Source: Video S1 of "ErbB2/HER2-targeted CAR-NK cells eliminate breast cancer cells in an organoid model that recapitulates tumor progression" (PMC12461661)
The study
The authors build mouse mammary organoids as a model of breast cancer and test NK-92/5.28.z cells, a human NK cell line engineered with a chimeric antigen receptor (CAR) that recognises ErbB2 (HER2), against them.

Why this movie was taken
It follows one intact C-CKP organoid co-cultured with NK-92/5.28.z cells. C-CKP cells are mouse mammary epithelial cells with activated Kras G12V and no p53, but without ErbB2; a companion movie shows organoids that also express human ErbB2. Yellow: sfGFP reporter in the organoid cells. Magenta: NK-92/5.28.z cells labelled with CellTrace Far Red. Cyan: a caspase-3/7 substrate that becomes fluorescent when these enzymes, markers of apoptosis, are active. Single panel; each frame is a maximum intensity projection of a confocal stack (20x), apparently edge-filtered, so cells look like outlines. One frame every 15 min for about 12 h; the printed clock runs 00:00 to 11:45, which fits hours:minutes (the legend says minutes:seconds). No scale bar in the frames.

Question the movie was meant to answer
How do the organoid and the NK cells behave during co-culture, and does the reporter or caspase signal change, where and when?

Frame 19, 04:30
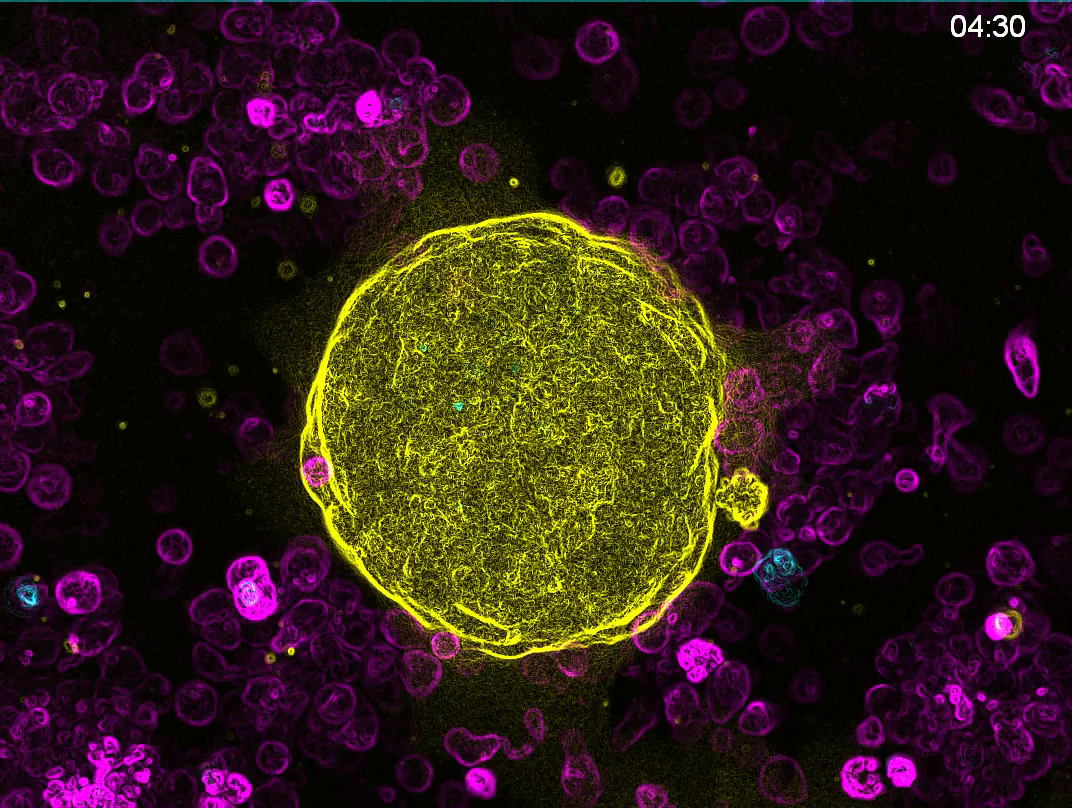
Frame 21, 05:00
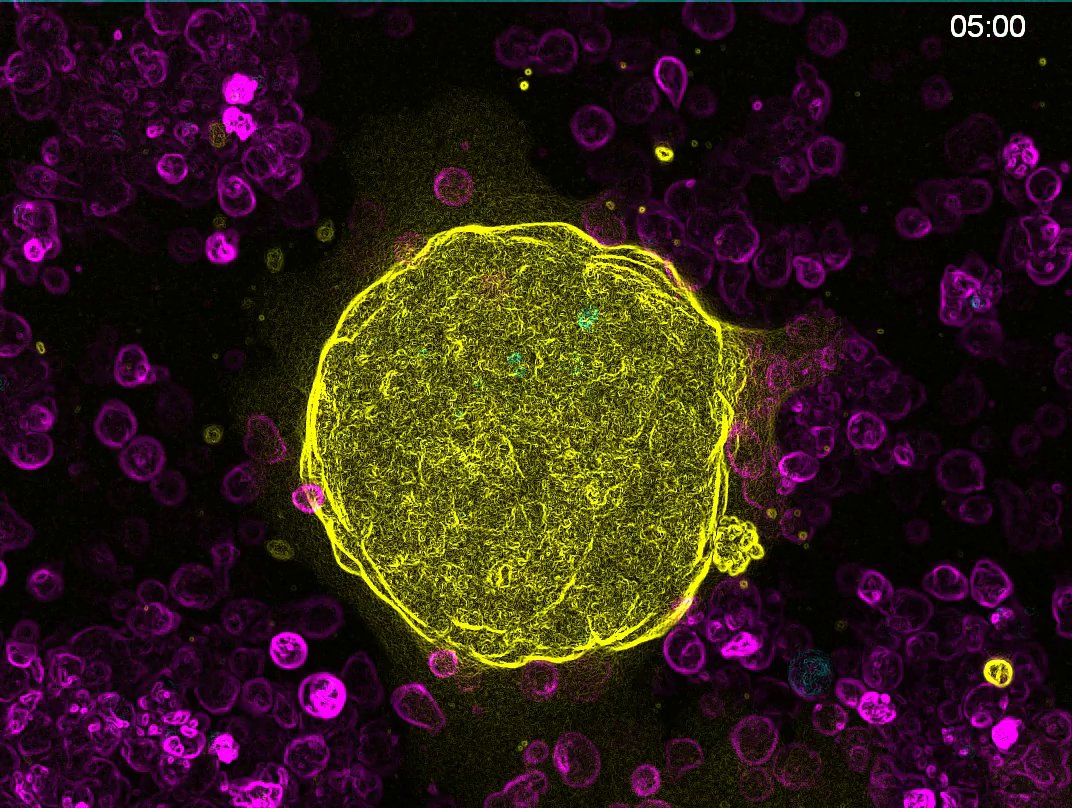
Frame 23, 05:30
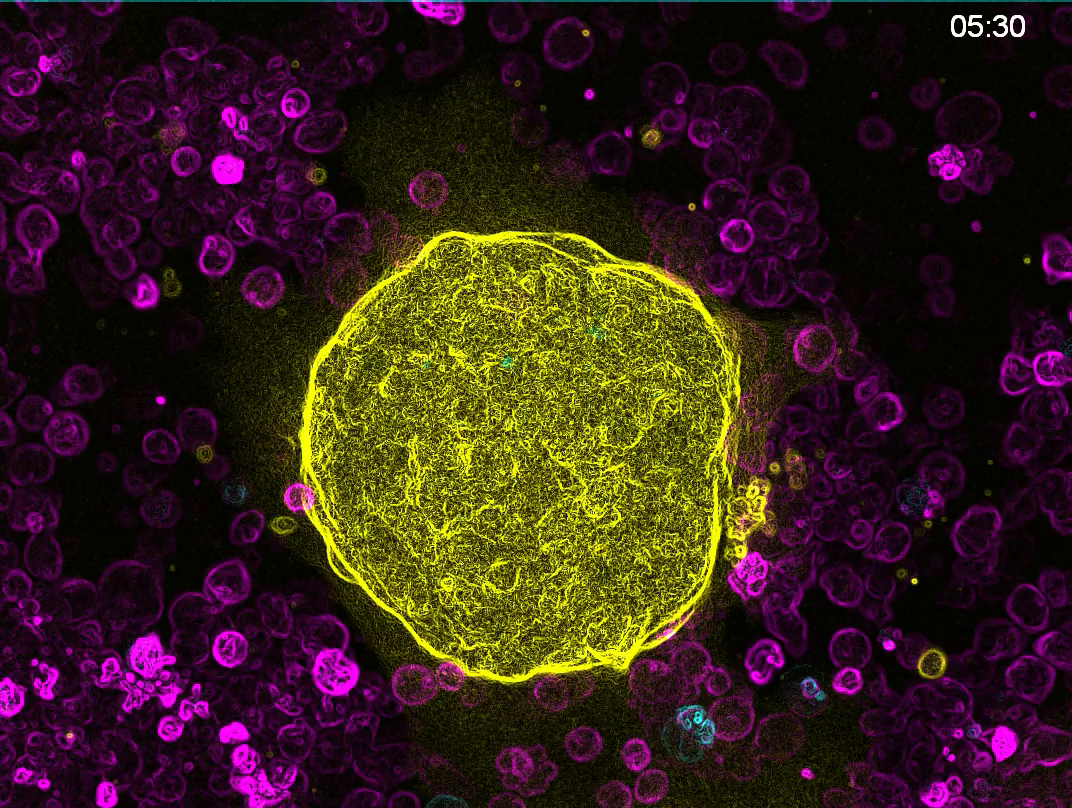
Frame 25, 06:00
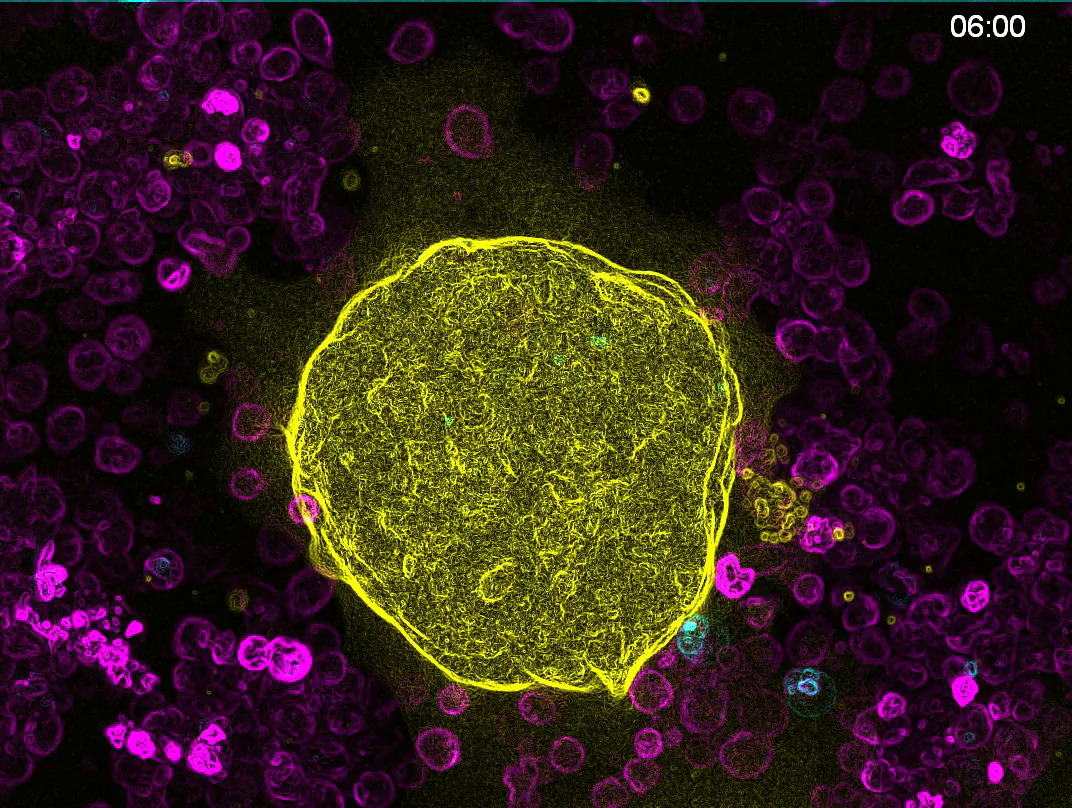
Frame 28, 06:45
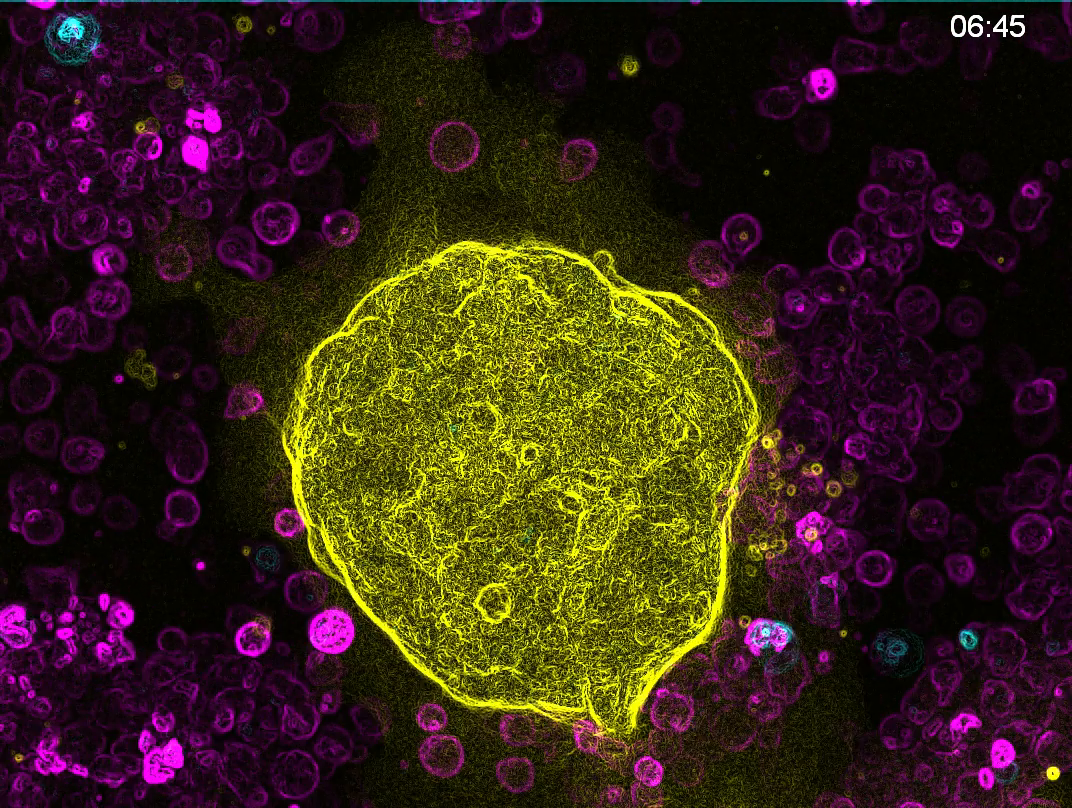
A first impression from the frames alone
Epithelial bodies fragment completely into long-lived sfGFP-retaining vesicles without caspase-3/7 signal. Seen: a blebbed sfGFP body is present at the lower right rim by 04:15, stays compact to 05:15, unravels into a string at 05:30 and scatters as small round vesicles. Similar bodies appear at the upper-right and lower borders around 08:00. Small sfGFP rings remain beyond the right flank to 11:45, although individual vesicles cannot be tracked throughout. No clear caspase signal appears in the bodies, while the same dye labels other cells and foci in the field. Known: cytosolic protein usually escapes when a membrane ruptures, whereas classical apoptotic bodies form downstream of caspase-3. Inference: sealed fragmentation without detected caspase fits neither simple lysis nor ordinary apoptosis; caspase-independent extrusion, a death route that stops short of caspase-3, live cytoplast shedding or poor substrate entry are possible. The consequence is that caspase counts may miss most epithelial losses here.

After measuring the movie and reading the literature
Shed organoid cells break up without caspase signal
In one movie, four cell-sized bodies at the edge of a tumour organoid kept their green reporter and showed no clear caspase dye, and at least one broke fully into small beads, but beads made when the same NK cells kill HER2-bearing organoids are mostly dye-free too, so how these cells died cannot be read from this dye.

The first reader saw yellow bodies leave the organoid, break into beads and show no caspase signal. The claim that a sealed, caspase-negative death occurred needs a DNA label, a second caspase sensor, a viability dye and a film without NK cells. None exists here, so what follows is about appearance, not mechanism.

The events are real but few: four bodies in one movie. One sits at the right rim from 04:15, strings out at 05:30 and becomes a scatter of rings. A second starts as a smooth rim bulge at 07:30 and is blebbed 15 min later. A third breaks into beads at the lower rim and leaves view. A fourth is first seen already detached at 10:45 and stays whole. Full break-up was thus followed in one of four. Rings on the right rise from 0-2 to 24, but rings also existed at time zero and none was tracked singly.

All four bodies lack clear caspase signal: mean cyan 5-12, against about 35-104 in positive objects of the same movie. A real cyan cell pasted in at a quarter of its strength would be found; at a tenth it would not.

The companion movie shows how little this says. There the same NK cells destroy ErbB2-bearing organoids and the authors read the rising caspase signal as specific lysis. Yet small yellow beads are cyan-positive in 9 of 221 detections early and 258 of 937 late, while chance overlap alone predicts 3 and 209. Yellow and cyan mostly sit on different beads. NucView 405 by general knowledge must bind DNA to shine; apoptotic bodies include a DNA-poor class, and dying monocytes shed beads with GFP but no DNA. A dye-free bead is therefore expected from ordinary apoptosis. But caspase-independent killing in both movies would look the same.

Two results go against my reading. Larger yellow objects in the companion movie are cyan-positive above chance (20 of 35 against 8 expected in frames 20-32), though by eye many are clumps touching cyan beads; here none of four is. And three compact bodies, which should still hold a nucleus, stayed dark for an hour or more. I keep caspase-independent loss at about 18%.

The paper describes no marked change in these organoids; its Fig. 4C shows bodies unmarked, and Fig. 4D a smaller signal rise with NK cells. What remains is a caution, that this dye leaves many reporter-filled fragments unscored, and most likely familiar cell disassembly in a new setting.

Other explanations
1. Caspase-3/7-independent death or extrusion, NK-induced or spontaneous: about 18%. For: 4 of 4 bodies dark, moderate signal would be found; large objects in mmc3 exceed chance overlap; shedding without caspase-3/7 exists in mouse gut (PMC8832966). Against: dye-free beads are also the rule in mmc3, so the readout does not discriminate; no independent death marker.
2. Live shedding, cytoplasts or large blebs: about 10%. For: sealed fluorescent bodies, B2 starts as a rim bulge. Against: B1's break-up into about 4 um beads; viability untested.
3. NK-induced necroptosis or lysis: about 4%. For: PMC8323222 reports necrotic NK killing with large blebs. Against: reporter signal is lost abruptly there, retained for hours here.
4. Drifted-in debris or NK cells carrying reporter: about 4%. For: 3 of 4 bodies have no seen origin, rings exist at 00:00. Against: B2's rim origin, little magenta in bodies.
5. Display hiding weak caspase (edge filter, contrast, compression): about 4% on its own, and it can add to the leading account. Strong signal is excluded; about 10% of a bright cell is not.

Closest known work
Nearest: PMC4490561 (opened): dying monocytes shed beads that hold GFP but exclude DNA. Same: reporter-filled beads, string-like stage. Differs: monocytes, apoptosis established, no NK cells. Left as new: only the setting, ErbB2-negative mammary organoid rim cells beside CAR-NK cells, 4 bodies in one movie.
PMC5663759 (opened): apoptotic bodies split into DNA-containing and DNA-poor subsets; would explain beads missed by a DNA-binding caspase dye. Differs: flow cytometry, no DEVD dye.
PMC8323222 (opened): NK killing of epithelial cancer cells by apoptotic or necrotic modes, the latter with large blebs and abrupt reporter loss. Differs: reporter retained here.
PMC6092488 (opened): in HeLa targets caspase-3 activity follows granzyme B by about 6 min. Differs: cytosolic sensor that does not need DNA. It speaks against long delay of the enzyme itself.
PMC8832966 (opened): mouse gut still sheds cells without caspase-3/7. Differs: gut, genetic loss.
PMC8771540 (opened): T-cell killing of colon organoids scored with a DNA-binding caspase-3 dye; passages returned do not discuss dye-free fragments.
PMC5216387 (not opened, abstract only): apoptotic bodies typically 1-5 um.

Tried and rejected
Delayed cyan in the B1 cluster: small cyan spots appear nearby at frames 37-43 but beside magenta NK debris, owner unclear. Crosstalk or clipping hiding cyan in yellow: rejected for moderate signal (spike-in; cyan foci under yellow in the organoid). All late rings as products of these bodies: rejected, rings predate them. My first-draft use of the late rise of cyan-positive beads in mmc3 (to about a third) as true conversion: dropped, since the rotation control shows chance overlap accounts for most of it. Using mmc3 as proof that yellow beads had active caspase: dropped, not shown. Caveats: ring counts depend on thresholds; the printed clock appears as a 'cyan' object in a check and was masked later; the rotation control moves outlines at constant radius and is approximate because debris is uneven.

